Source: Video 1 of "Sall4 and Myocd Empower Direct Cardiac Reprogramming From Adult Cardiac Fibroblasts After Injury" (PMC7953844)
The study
The authors isolate cardiac fibroblasts from the infarcted tissue of adult mice 5 days after myocardial infarction, culture them, and use doxycycline-inducible lentiviruses to express combinations of transcription factors, testing which combinations convert them into cardiomyocyte-like cells.

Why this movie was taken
It is part of the test of individual factors in the cocktail. From the text and file order, the cells received Gata4, Mef2c and Tbx5 plus Sall4; the file has no descriptive caption, so this assignment is likely but not certain. It is a single greyscale transmitted-light view, apparently phase contrast, of a live culture, with no fluorescent marker shown. Scale bar 100 µm. No clock is printed; the frame interval and the day after infection are not stated for this movie. Many stored frames are duplicates (about 180 of 555 are distinct).

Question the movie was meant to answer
Do cells given this factor combination show spontaneous contractile activity, and if so, where in the field and with what pattern?

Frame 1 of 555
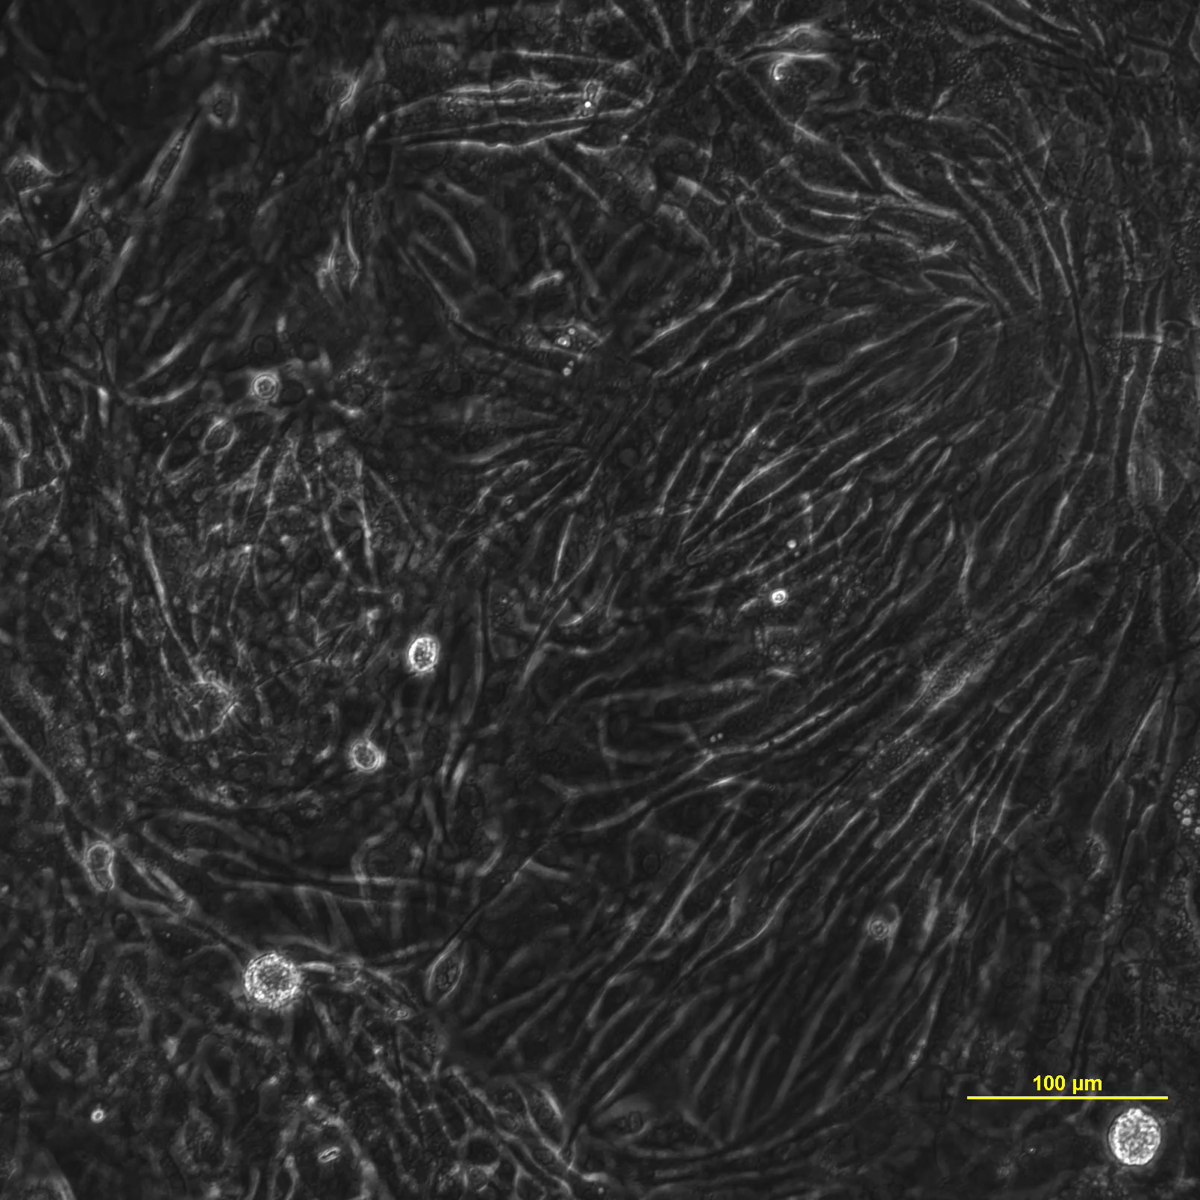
Fibroblasts that populate the mouse heart after an infarct normally proliferate, lay down collagen and pull on the scar slowly with actin stress fibres; they do not beat. Here they were probably given Gata4, Mef2c and Tbx5 plus Sall4. In other work, the first three factors together open and activate cardiac genes, including those for sarcomere proteins, ion channels and calcium handling. A converted cell beats only if these parts work together: membrane depolarisation admits calcium, the sarcoplasmic reticulum releases more, myosin shortens the sarcomeres, and calcium is pumped back so the cell relaxes. Gap junctions can spread the beat to neighbours, so the pattern of motion will tell whether cells fire alone or as a coupled patch.

At this moment the culture is a dense, confluent sheet. Most cells are long spindles packed side by side in sweeping parallel bundles, the typical order of crowded fibroblasts. To one side, in the close-up, the cells are less ordered, with granular, overlapping bodies and thin strands converging on a few points, possibly lines of tension or attachment. A few rounded, refractile cells sit on top, probably detaching, dying or dividing. Shape alone cannot identify converted cells, and a single frame cannot show contraction; rapid, repeated shortening with relaxation would be the evidence.

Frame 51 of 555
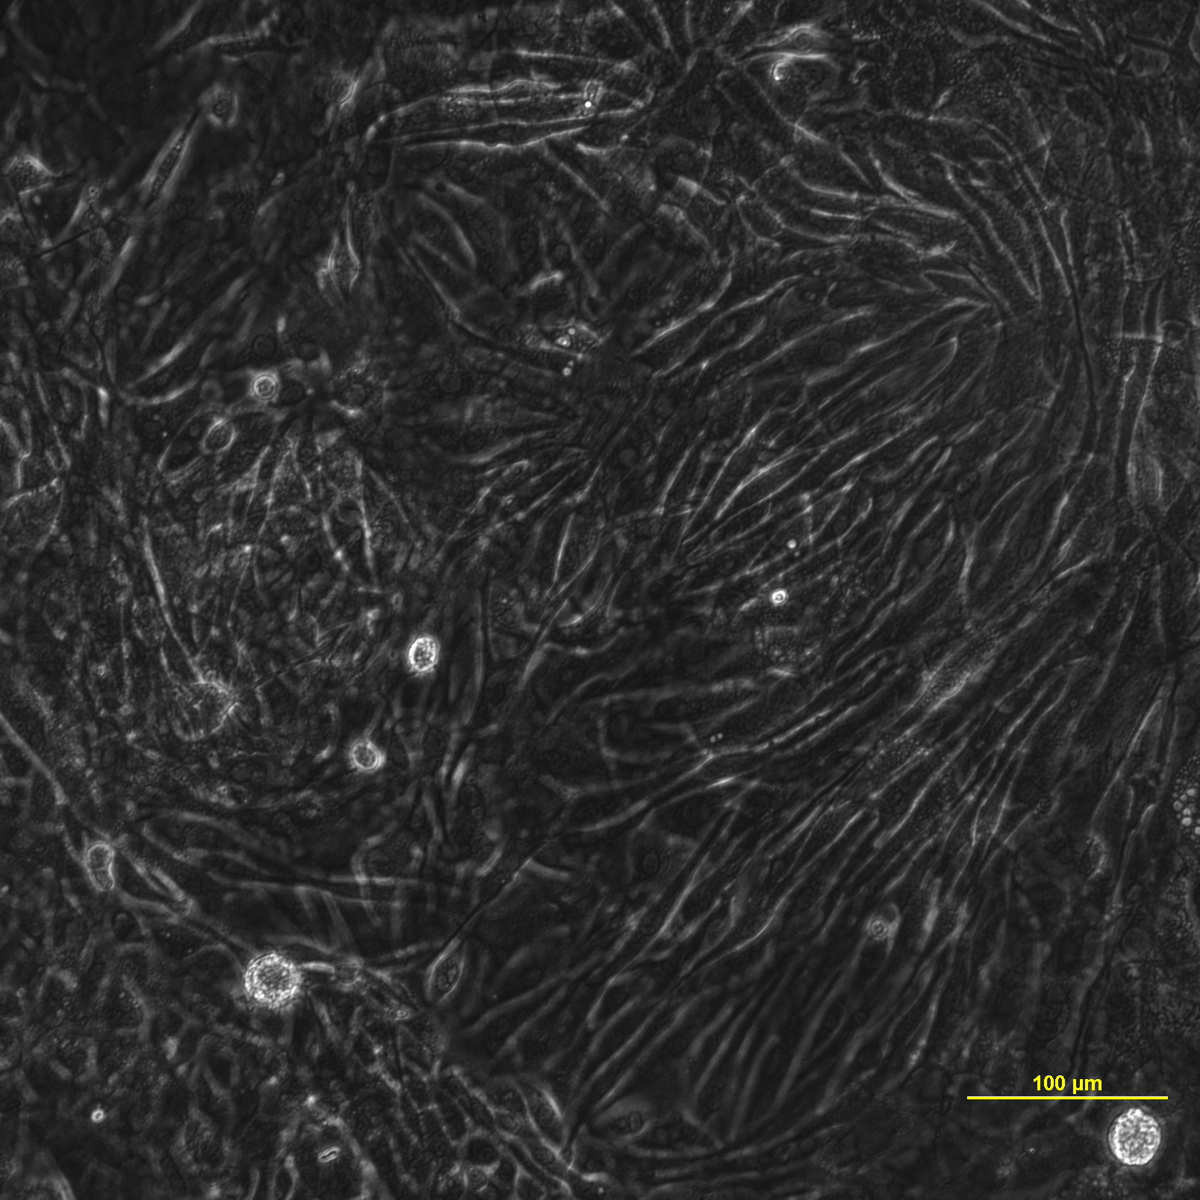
The sheet as a whole stays at rest over this interval, with one small exception. From about frames 11 to 19 a group of spindles in the middle bundle shifts by roughly 0.5–0.7 µm toward a common point and then returns, while spindles around them hold still. This could be a weak twitch of one or a few cells that does not spread. Elsewhere the spindles keep their lengths and spacing, the disordered, granular patch stays in place, and the rounded cells neither detach nor divide. Steady tension from actin stress fibres, balanced by adhesions to neighbours and matrix, would look like this.

This does not rule out beating. A cardiomyocyte-like twitch shortens and relaxes back to its resting shape, so a long quiet stretch may simply be the pause between beats. The stored picture is renewed only about every nine frames, so a very brief beat could also be missed. What the interval does argue against is large, sustained shortening or migration. Whether any larger group of cells here has a working calcium–sarcomere cycle remains open.

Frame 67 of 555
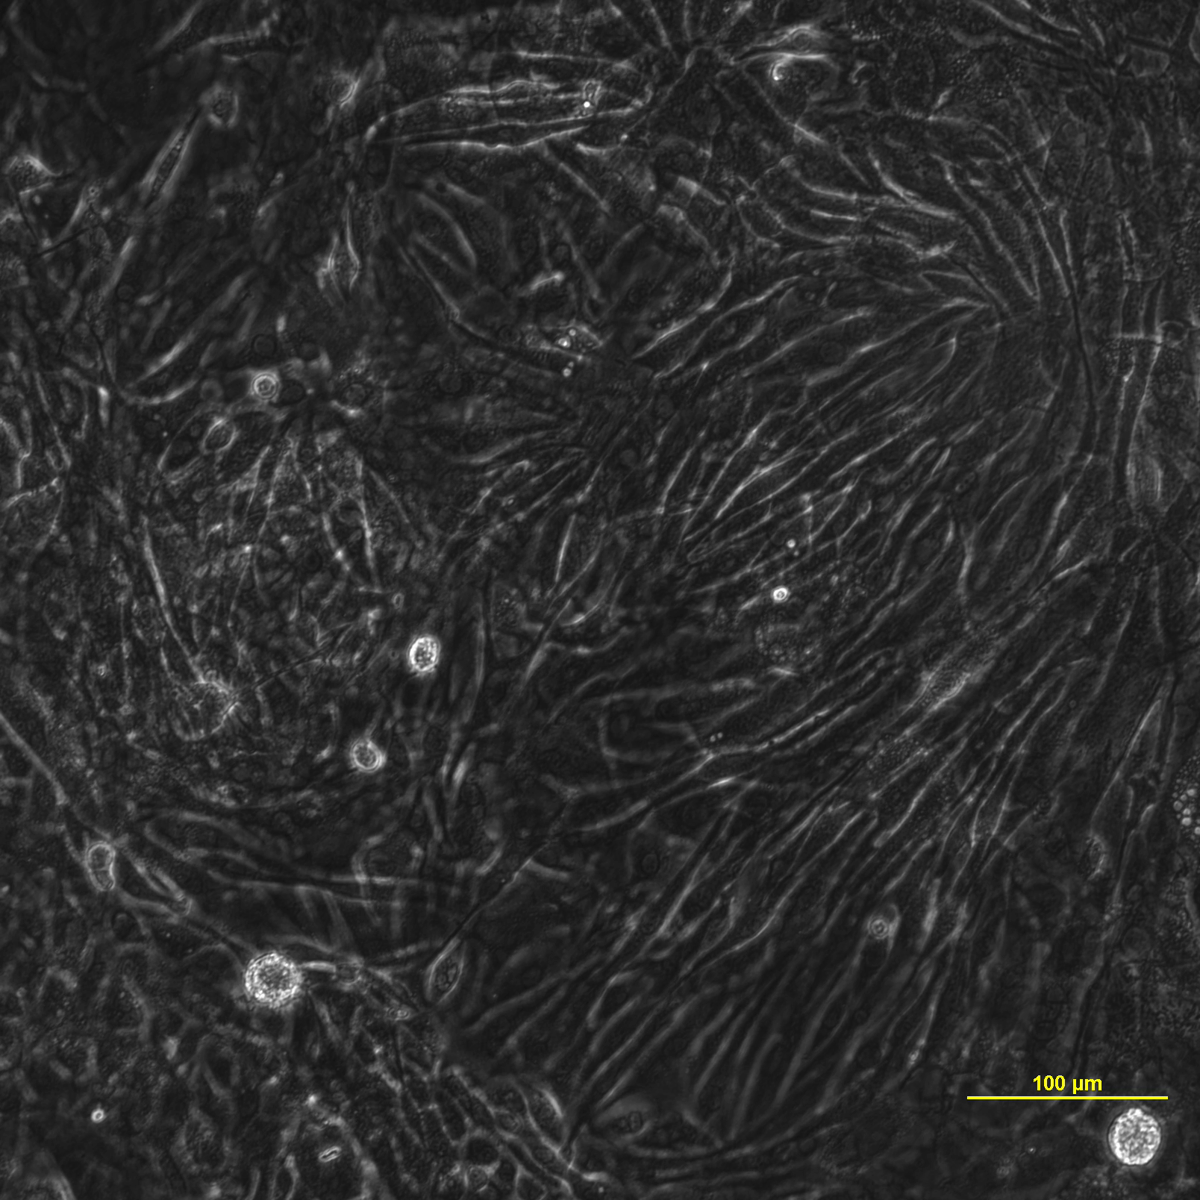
The middle of the sheet contracts, and this is a large, coordinated pull rather than a few weak cells. At frame 57 roughly two-fifths of the field moves at once toward a line through the middle bundle. The looped spindle ends on the side of the disordered patch travel about 2 µm inward, the spindles of the far convergence travel about 1.5 µm the opposite way, and the small refractile body is carried nearly 2 µm. Cell area near the centre falls by about 4%. Opposite sides drawing together cannot come from stage drift, and a focus change would not produce inward motion from all sides. The disordered patch barely moves, although the bright rounded cell at its edge is dragged about 1 µm toward the bundle.

By frame 66 the middle has let go of a third to almost half of its displacement, while the long parallel bundle farther out is displaced for the first time. A rise within one renewal of the picture and a slower release fit calcium-triggered sarcomere shortening followed by reuptake; stress fibres usually hold or change tension more slowly. The later start in the outer bundle could be electrical spread through gap junctions, or slower mechanical dragging. Recurrence would be needed to call this beating.

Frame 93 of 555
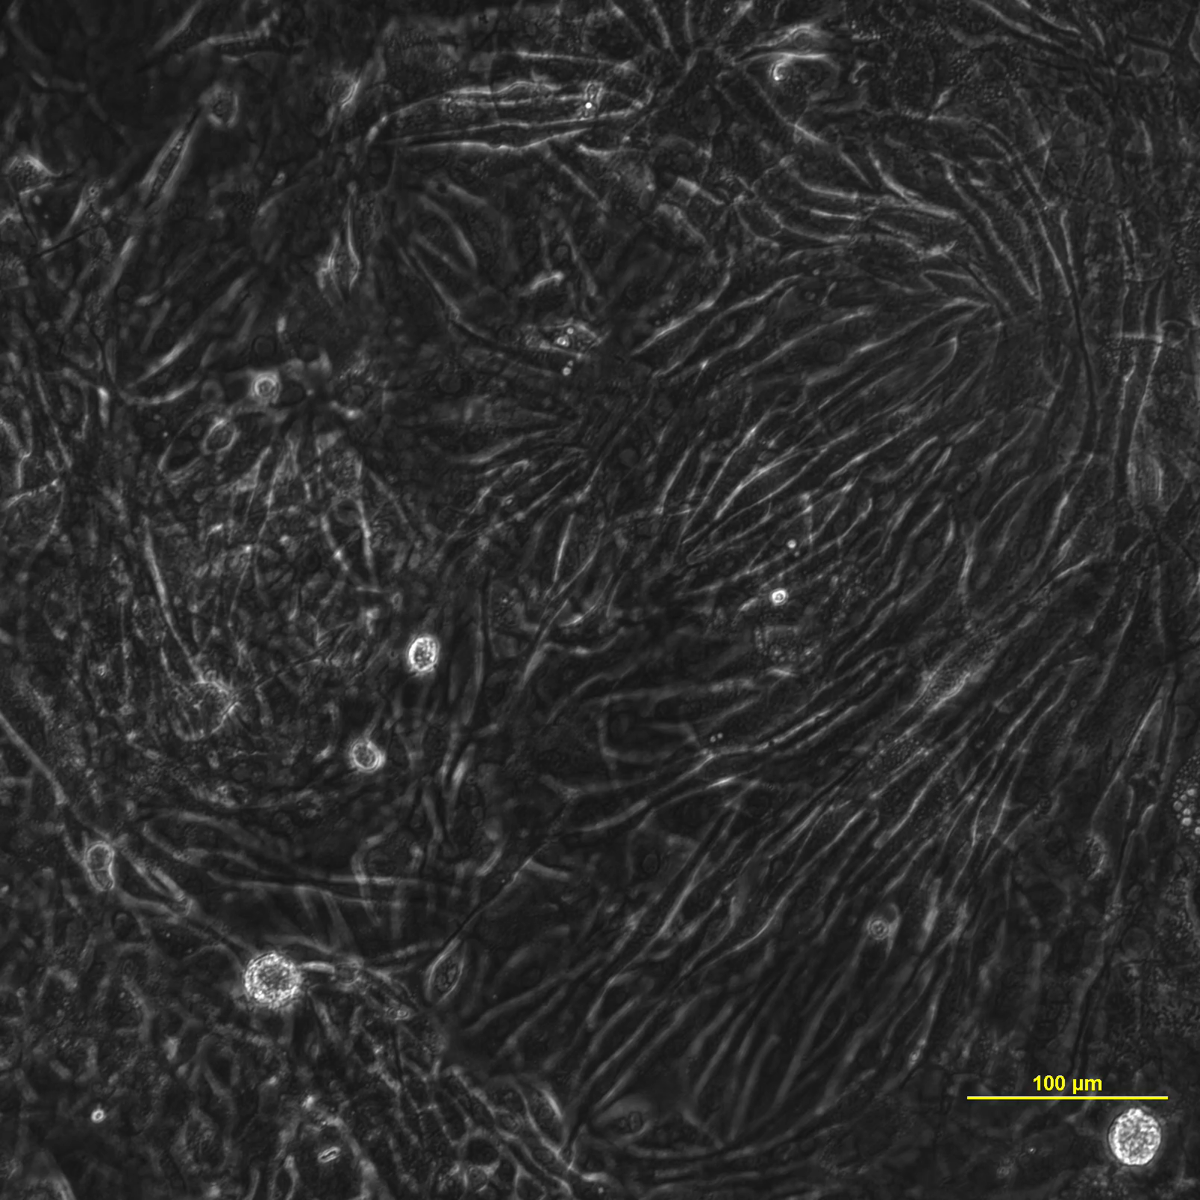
The middle bundle finishes relaxing, and then other cells begin to pull. At frame 75 the middle spindles and the far convergence keep only about 15% of their displacement, and by frame 85 the refractile body is back at its resting place. A twitch that shortens quickly and returns fully to its starting posture is what sarcomeres driven by a calcium pulse would do; a lasting rise in stress-fibre tension would not reverse this way.

From frame 85 a separate group contracts: the spindles at the top margin and those running from them toward the dark convergence point move about 1 µm toward each other. At the same time the fan in the disordered patch is drawn in slightly, by about 0.5 µm. The middle bundle stays still, so these cells are not simply being towed by it. They may be a second source of excitation, or cells reached late by a slowly conducted signal from the middle. The full size of the patch's pull is not yet seen.

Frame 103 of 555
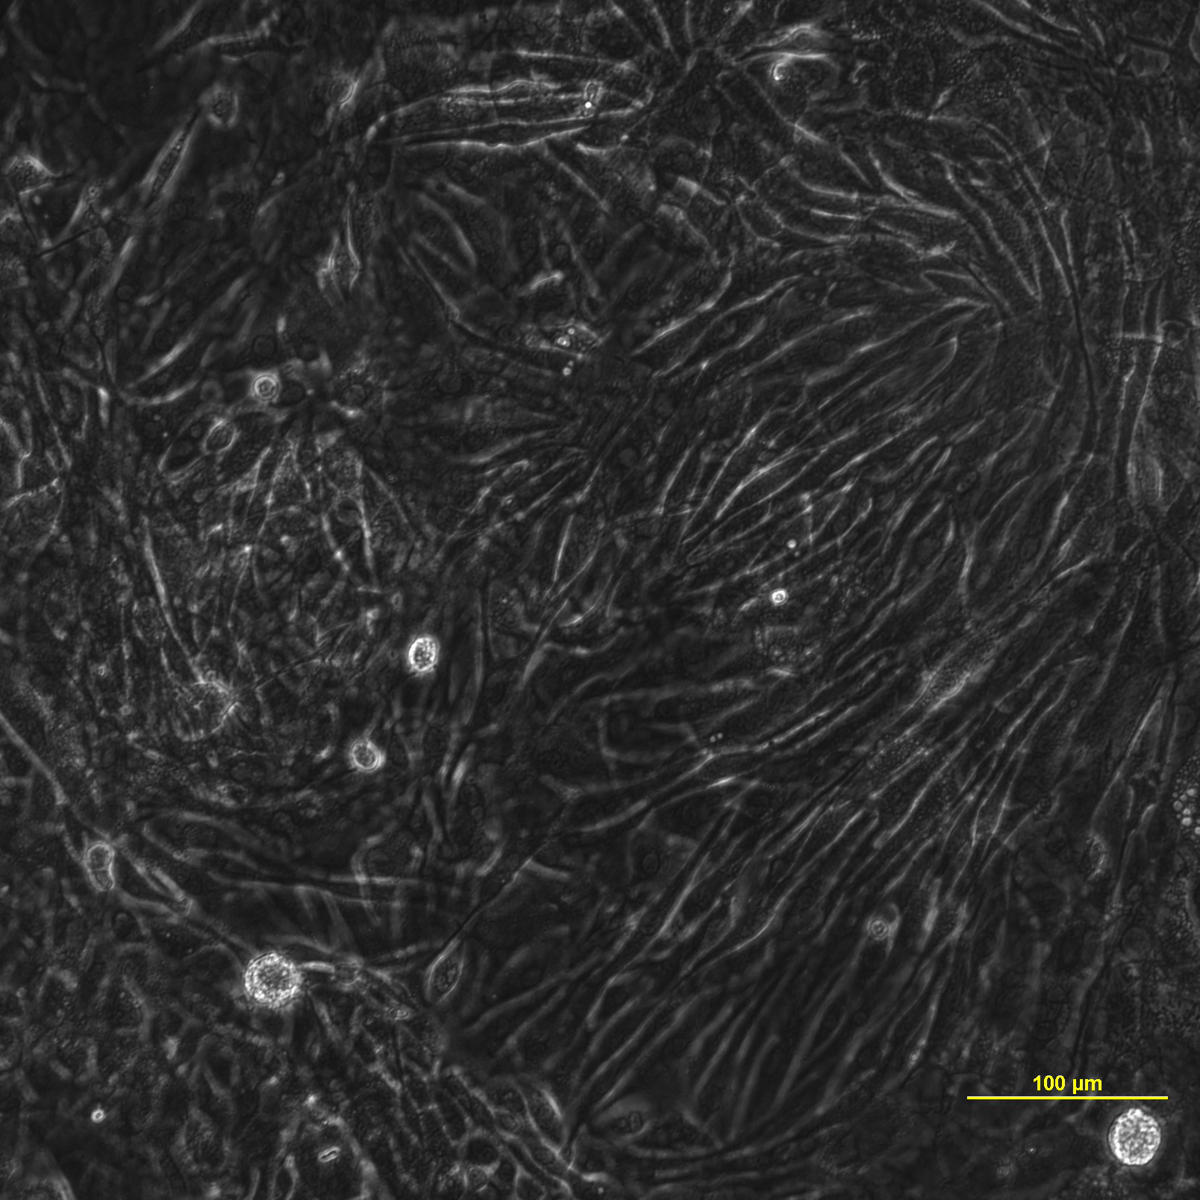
The disordered patch contracts as a unit. From frame 94 the two rounded cells at the fan's upper end are pulled about 2 µm into the patch, strands and granules from all sides move toward its middle, and the rounded cells on the opposite side shift by about 0.7 µm toward them. The patch centre loses about 4% of its area. The middle bundle is almost still, moving only slightly as if tugged toward the patch. By frame 103 the patch has let go of about four-fifths of the displacement.

Convergence from every side, followed by release, points to shortening inside the patch and not to drift or focus. Calcium-triggered sarcomere contraction in cells beneath the fan would explain it, with the rounded cells carried passively. The top-margin spindles relax partway while the patch is at its peak. The order, middle first, then top margin, then patch, could be slow conduction around poorly coupled cells or separate pacemakers firing in turn; one round cannot tell these apart.

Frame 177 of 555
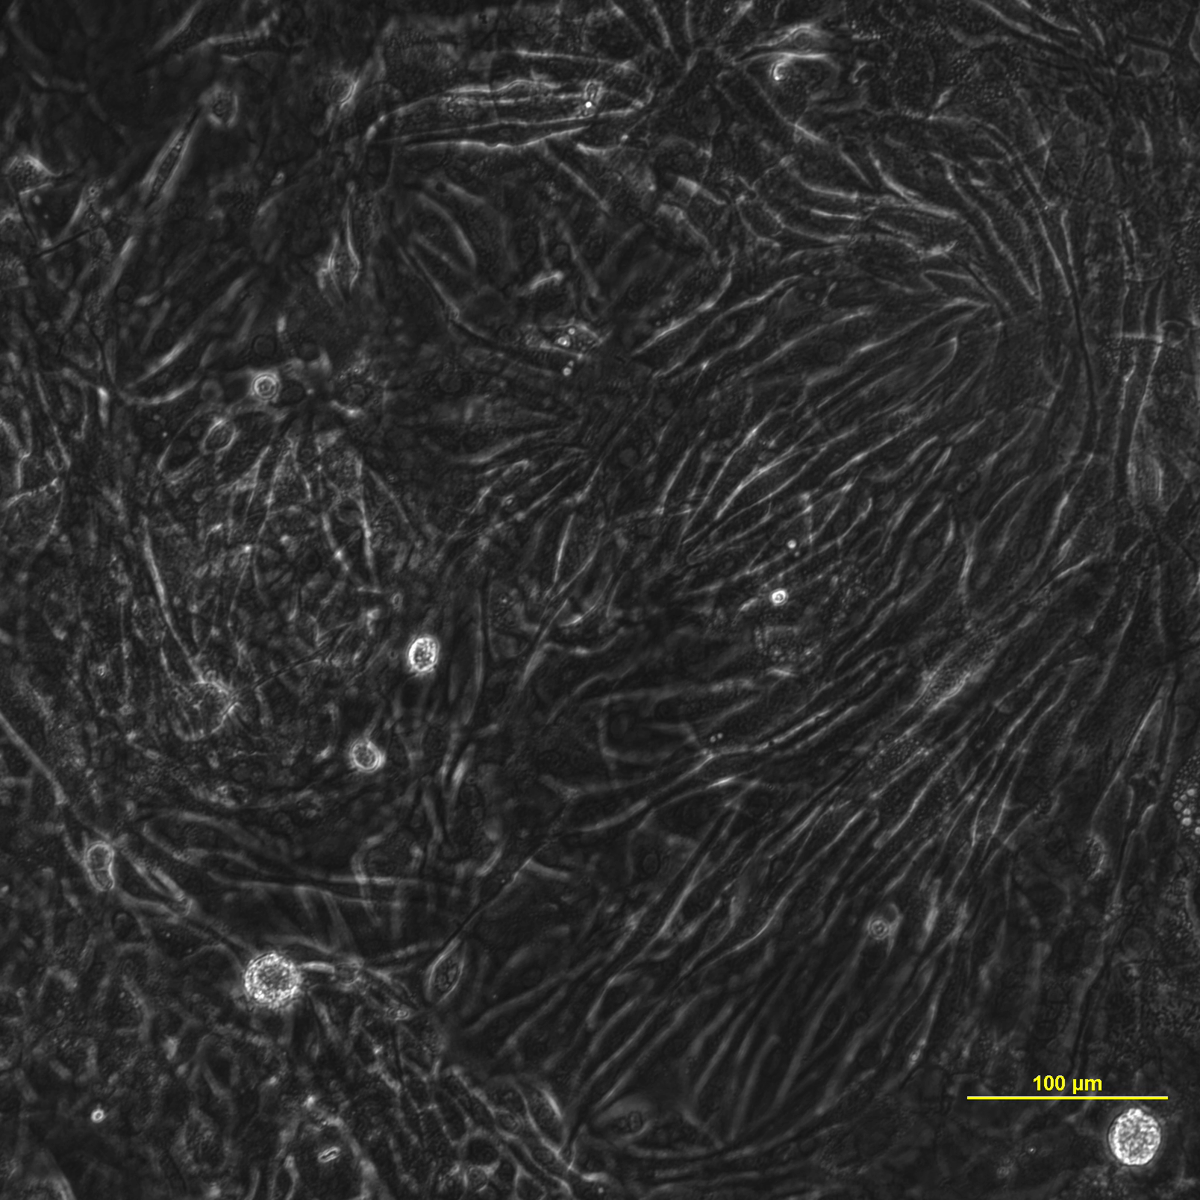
The sheet is back at rest for most of this interval, and no large group contracts. The patch's small remaining displacement dies away by about frame 121, so its relaxation has a slow tail. After that the fan, its rounded cells and the middle bundle's refractile body keep their resting positions. This long, stable posture fits cells with low calcium and lengthened sarcomeres, between beats.

Two small, local twitches break the quiet. From about frames 140 to 158 flat cells on the outer side of the disordered patch shift by about 0.8 µm, and from 168 the same small group of middle spindles that moved near frame 11 shifts again by about 0.7 µm. Each stays confined to an area tens of micrometres wide. These cells are probably contracting alone, too weakly coupled, or with too small a calcium release, to recruit neighbours; local changes in stress-fibre tension remain possible. The absence of any large pull shows that the beat, if it recurs, has a long pause.

